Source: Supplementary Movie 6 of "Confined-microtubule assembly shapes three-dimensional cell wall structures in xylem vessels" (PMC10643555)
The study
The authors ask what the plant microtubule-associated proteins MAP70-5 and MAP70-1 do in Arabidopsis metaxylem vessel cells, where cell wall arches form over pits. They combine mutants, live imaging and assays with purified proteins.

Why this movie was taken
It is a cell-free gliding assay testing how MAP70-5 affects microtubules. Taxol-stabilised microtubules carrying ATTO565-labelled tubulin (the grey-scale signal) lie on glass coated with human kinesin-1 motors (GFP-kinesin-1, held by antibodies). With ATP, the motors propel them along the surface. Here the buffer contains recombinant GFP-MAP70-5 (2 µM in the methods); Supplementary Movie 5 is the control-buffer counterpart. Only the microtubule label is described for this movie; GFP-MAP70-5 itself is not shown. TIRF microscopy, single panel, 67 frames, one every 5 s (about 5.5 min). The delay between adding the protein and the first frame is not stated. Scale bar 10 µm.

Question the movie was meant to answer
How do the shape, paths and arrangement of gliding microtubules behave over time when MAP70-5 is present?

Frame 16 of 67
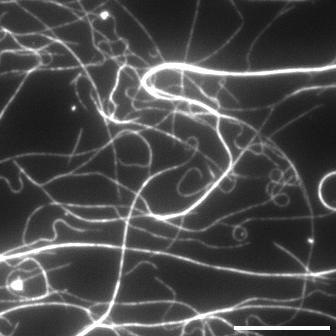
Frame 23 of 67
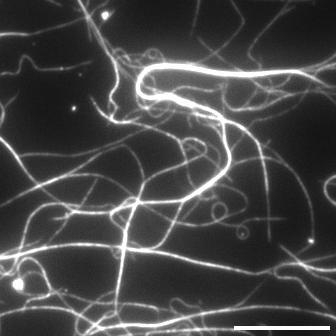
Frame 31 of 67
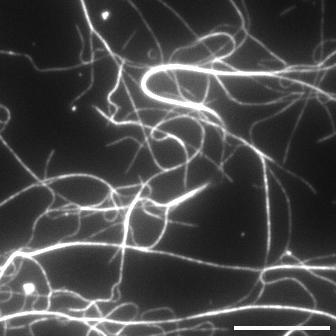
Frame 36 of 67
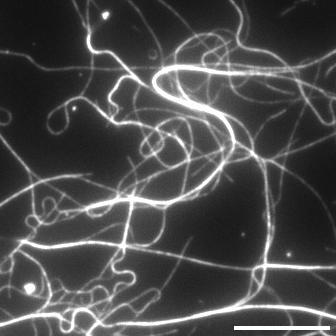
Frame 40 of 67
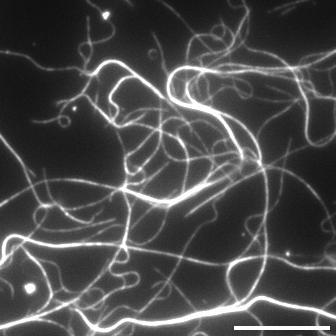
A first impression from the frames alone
A kinked strand appears immobile for over 4 minutes among working motors. Seen: from about frame 14 the strand rising from the star-like junction keeps the same small S-shaped kink at its foot. Its top curls over around frames 34-38, and the resulting hook then barely changes to frame 67, although filaments and bundles glide past, over and around it. The notes call the junction pinned but do not follow this strand. Established: kinesin pushes each microtubule minus-end first, so antiparallel partners locked together would work against each other. Inference: this could be a MAP70-5-linked antiparallel pair or small bundle in force balance. Dead motors, or adhesion through protein or antibody on the glass, would look the same. If it is antiparallel linking, arrest would be a separate effect from softening.

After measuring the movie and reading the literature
Kinked microtubule strand creeps while neighbours glide
In one dish where motor proteins push microtubules across glass with a plant protein added, one kinked strand held its path for over four minutes and crept about fifty times slower than a neighbour, but the movie cannot say whether the plant protein, a knot or the glass held it.

This rests on one strand in one movie, and the tests that would name a cause (marked polarity, visible or untagged MAP70-5, washout) cannot be run on these files.

The strand is there. From about frame 12 it rises from the old junction and is still recognisable at frame 67. Its foot and lower stem keep one path to within about 0.16 um (medians, frames 17-65); the tip swings when it joins a bundle, and the S flattens after frame 53.

It is not immobile. The uneven tubulin label marks the strand, and the marks creep toward the foot by 1.0-1.3 um in four minutes, about 4-6 nm/s, also without re-registering each frame. A free tip beside it moved at about 260 nm/s. None of 49 one-frame steps exceeded 3 pixels. The same measure on a Movie 7 microtubule reads near zero while caught and 8-13.5 pixels per frame once freed. A brightness front ran from tip to foot in frames 33-37 and stayed, probably a filament joining.

Comparison with controls is thin. Over 240 s this movie has 11 clusters of fixed paths and the one dense control field has four isolated sites, no more than chance. Paths are not arrested material, and the hook itself only straddles the cut. In the sparse movies, one filament was held without MAP70-5 and one with it, and gliding was faster with it (390 against 268 nm/s), so MAP70-5 is no general brake.

My best guess is a crosslinked strand loaded at both ends and hauled slowly (about 0.4; inference). Antiparallel force balance gets 0.2: the marks move mainly one way and an equal slow opposite pattern is absent, though a locked, weak or fast partner would be missed. Tethering to the glass gets 0.3: anti-GFP antibody holds the kinesin and the added protein is GFP-tagged.

The paper crosslinks and bundles microtubules with MAP70-5 (Fig. 5), reports bending and rings (Fig. 6) and prints this field in Supplemental Fig. 6; in what I read it does not mention arrest or creep. The nearest work I opened is stalling of antiparallel overlaps by PRC1 and Kif4A (PMC6200392); pinned filaments in kinesin gliding are ordinary (PMC5175155). What is left is a small new case: one creeping, kinked strand of unknown cause.

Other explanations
(a) Antiparallel MAP70-5-linked filaments in force balance, about 0.2. For: near-zero net speed; crosslinking known. Against: pattern mostly one-directional and no equal slow opposite pattern; the newcomer front runs the same way as the creep. Not excluded: rigidly locked partners share one pattern, and a weak or fast-sliding partner would escape the test.
(b) Surface tethering, about 0.3. For: the glass carries anti-GFP antibody to hold GFP-kinesin and the added protein is GFP-MAP70-5, so free antibody could hold it as a tether (inference); Movie 7 has 1 filament held at a bright clump for about 32 frames without MAP70-5. Against: no bright clump on the strand; over 1 um of creep argues against one permanent anchor, not many weak ones; most Movie 8 tracks glide.
(c) Strand lifted off motors or weakly driven, about 0.1. It stays sharp in TIRF; height was not measured.
(d) Drift, tracking or display artefact: unlikely after checks.

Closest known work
Nearest opened: PMC6200392 (passages). PRC1 with Kif4A slides then stalls antiparallel microtubules into stable overlaps. Same: a crosslinked pair that stops under motor activity. Differs: end-tags stop it, one filament is immobilised, polarity was established.
PMC5175155 (opened, passages): kinesin gliding of taxol microtubules with pinned filaments attributed to inactive motors, and curved protofilament bundles, with no crosslinker. Same ordinary cause of arrest.
PMC10643555 (opened): source paper, same field, no analysis of slow strands.
PMC12056559 and PMC9730755: search abstracts only (simulated pinned filaments; kinesin-bent bundles).
Left as new: one strand, in a MAP70-5 assay, creeping at about 5 nm/s in a kept kink, cause unknown. Literature search was limited to 7 queries.

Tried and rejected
Drift, repeats, saturation. Apex registration as the source of the creep: rejected, same creep in a fixed frame. Bulk flow at gliding speed: rejected. True immobility: rejected. Equal two-way slow sliding: not found, but the test misses weak or fast partners. A positive control on a filament inside Movie 6 failed because static crossings dominated. Bundle kymographs elsewhere were unreadable, so I could not count how many of the 11 fixed-path clusters are truly arrested. One narrow sub-window failed for lack of points. First persistence scan was redone without scale bar and spots. The hook passes that score only partly: 0.61 and 0.73 at 48 frames against a 0.7 cut, 0.66-0.88 at 24 frames.

